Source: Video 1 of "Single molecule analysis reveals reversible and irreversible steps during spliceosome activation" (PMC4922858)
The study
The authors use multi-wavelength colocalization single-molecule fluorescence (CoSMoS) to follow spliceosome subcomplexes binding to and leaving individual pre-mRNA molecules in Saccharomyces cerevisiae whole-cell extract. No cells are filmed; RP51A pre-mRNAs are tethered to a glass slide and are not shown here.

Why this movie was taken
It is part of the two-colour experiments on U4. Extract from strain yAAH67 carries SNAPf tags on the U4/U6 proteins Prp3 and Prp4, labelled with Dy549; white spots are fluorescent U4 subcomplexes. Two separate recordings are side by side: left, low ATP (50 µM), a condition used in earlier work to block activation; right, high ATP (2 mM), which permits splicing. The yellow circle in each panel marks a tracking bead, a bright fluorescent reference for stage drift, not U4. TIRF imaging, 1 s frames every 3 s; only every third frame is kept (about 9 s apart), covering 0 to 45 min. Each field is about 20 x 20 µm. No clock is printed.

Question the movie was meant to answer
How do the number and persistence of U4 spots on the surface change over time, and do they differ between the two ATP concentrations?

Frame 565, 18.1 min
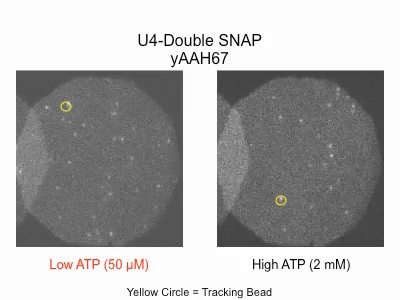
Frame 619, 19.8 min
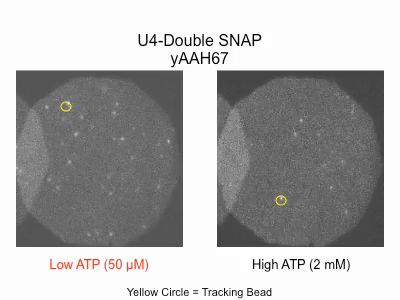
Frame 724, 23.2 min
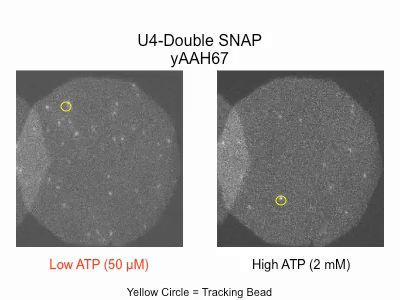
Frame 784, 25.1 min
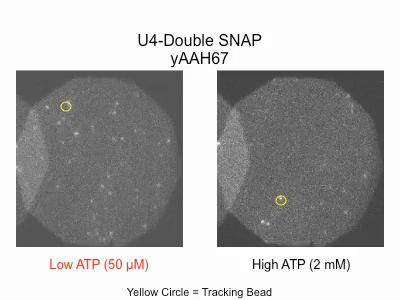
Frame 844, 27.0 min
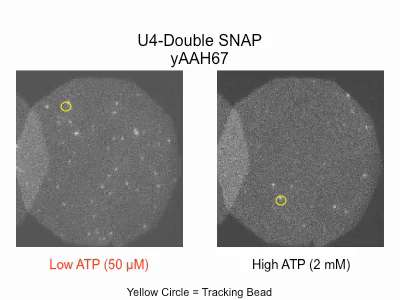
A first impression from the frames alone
One high-ATP site holds U4 for about ten minutes, is empty for over four, then holds U4 again. Frames: U4 is held from about 17.3 to 27.4 min, is not made out afterwards, and is back at the same position at 31.8 min, gone by 32.5 min. Knowledge: U4 leaves either alone during activation or with the whole tri-snRNP. Inference: the gap is long for blinking, so one pre-mRNA may have lost a tri-snRNP before commitment and recruited a new one. That would make tri-snRNP joining reversible even with ample ATP. A neighbouring RNA within the diffraction limit or a sticky patch would look the same.

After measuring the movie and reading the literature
One site held the splicing part U4 twice
At one spot in the high-ATP recording, the splicing component U4 stayed for ten minutes, vanished for over four, and came back for about half a minute at the same place, which fits the repeated binding that the paper itself counts and explains.

U4 enters the spliceosome in the tri-snRNP and leaves either alone, at activation, or with U5, when the tri-snRNP is discarded. The first reader saw one high-ATP site hold U4, empty, and hold it again, and proposed that tri-snRNP joining is reversible even with ample ATP.

Three things the interpretation needs cannot be tested in this movie: that the site is an RNA, that U4 came with U5, and that it left before activation.

What is seen is clear. The site is lit in 53 of 53 frames from 17.3 to 27.4 min, dark in all 23 until 31.7 min, and lit in 4 of 4 from 31.8 to 32.3 min (pictures). Brightness is similar. The small shift between the two spots matches the stage drift of reference spots, leaving 0.15 px.

The behaviour is not special to this site. In the same field, 12 of 88 sites are re-occupied after an empty gap, against 2.7 expected by chance, maximum 8. Returning to the same place is what RNA-bound sites would do; sticky patches would do it too.

Video 2 supplies U5. Of 61 same-place U4 returns, 7, at 6 sites, have U5 with both occupancies and absent just before the second. Reading U5 at displaced positions gives 0.06. Those few returns look like a fresh tri-snRNP; one site loses U5 fully and then gains both together. But 24 of 61 show no U5 at either occupancy, so many returns may not be tri-snRNP. Another 9 with U5 throughout are no more than chance overlap.

Re-binding to one RNA is therefore the likely reading, at about 65%. Loss before commitment is not shown. The ten-minute hold does not settle it: it is longer than the activation dwells plotted in Fig. 5D, and the long discard component in Fig. 4 is 0.03 +/- 0.04. Its length also makes U4 bound off the pathway a serious rival (about 20%).

The source paper already makes the general claim, with the controls missing here. About 22% of pre-mRNAs bind tri-snRNP more than once at 2 mM ATP, 49 of 481 go through repeated activation, joining is called reversible, and re-binding waits have time constants of about 490 to 620 s. Fig. 6 shows such traces, and Fig. 2C and its supplement 2E show the same U4-only pattern from this kind of experiment. Fig. 8 draws the reversible step. The finding is a correctly spotted, ordinary example, with nothing general left as new.

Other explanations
1. Activation, U5 loss, then a new tri-snRNP on the same RNA: same U4 trace; a variant of the best reading and perhaps a third of it. Paper: 49 of 481 RNAs had two or more such rounds. Against here: the ten-minute U4 hold exceeds the plotted activation dwells.
2. U4 not bound as tri-snRNP, or a sticky patch, for one or both events: about 20%. For: 24 of 61 returns without U5, the unusually long hold, and field-wide same-site return, which sticky patches would also give. Against: the paper's U4-only events often lasted a single frame, and its control rate is about a quarter of the re-binding rate.
3. A second RNA within the diffraction limit: about 8%. Against: 0.15 px agreement and 12 sites against 2.7 by chance. The site was picked from many, which weakens the single-site argument.
4. Dark state of a complex that never left: about 5%. Against: 0 of 23 frames lit in the gap after 53 of 53 lit; up to two dyes per complex. Dwells at two laser powers agree, which speaks to bleaching, not directly to long dark states.
5. U4 re-binding while U5 stayed: about 2%. Paper: 15 of 260, only 5 beyond one frame. My 9 of 61 Video 2 returns with U5 throughout the gap are not above displaced positions (6.8 on average, maximum 14), so they are no evidence for it.
6. Drift or repeated frames: excluded for this site.

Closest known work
PMC4922858 (source; opened): same behaviour, ATP and extract, with RNA map, U5 label and RNA-free controls. What differs: only this one molecule, with a long first hold; nothing general is left as new.
PMC6035042 (human pre-spliceosome CoSMoS; opened at passages): RNA-specific binding and dissociation of spliceosomal subcomplexes in human extract; the passages read do not cover U4 or tri-snRNP re-binding.
PMC5779234 (yeast E complex, U1 and BBP; search abstract only): dynamic binding at an earlier step.
PMC4935976 (human Prp28 mutant; search abstract only): loosely bound tri-snRNP before stable B complex, in bulk.
Hoskins et al. 2011 is cited by the source for reversible tri-snRNP association; not found in my searches and not read.

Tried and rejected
- RNA-free control: cannot be run, no RNA image in either movie. Random positions test chance overlap, not stickiness.
- Pair counts: replaced by sites, 12 of 88, because pairs overcount; the excess over chance shrinks to about 4-fold.
- U5 present throughout 9 of 61 gaps: matched by displaced positions (6.8), so not evidence of U4 re-binding to a U5-bound complex.
- U5 with both occupancies, 20 of 61, against 7.4 displaced (max 14): real excess, but some of it is background.
- U5 mapping: 86 joint arrivals at zero lag against 1-4 at shifted lags; fitted to joint arrivals, so not independent, hence the displaced control.
- Third event at 41 min: too faint. First clock scale: corrected.
- A gap-window average with faint residual signal came from overlap with re-binding frames; the frame-by-frame count is 0 of 23.
- Low ATP as a negative control: not used, the paper shows re-binding there too.

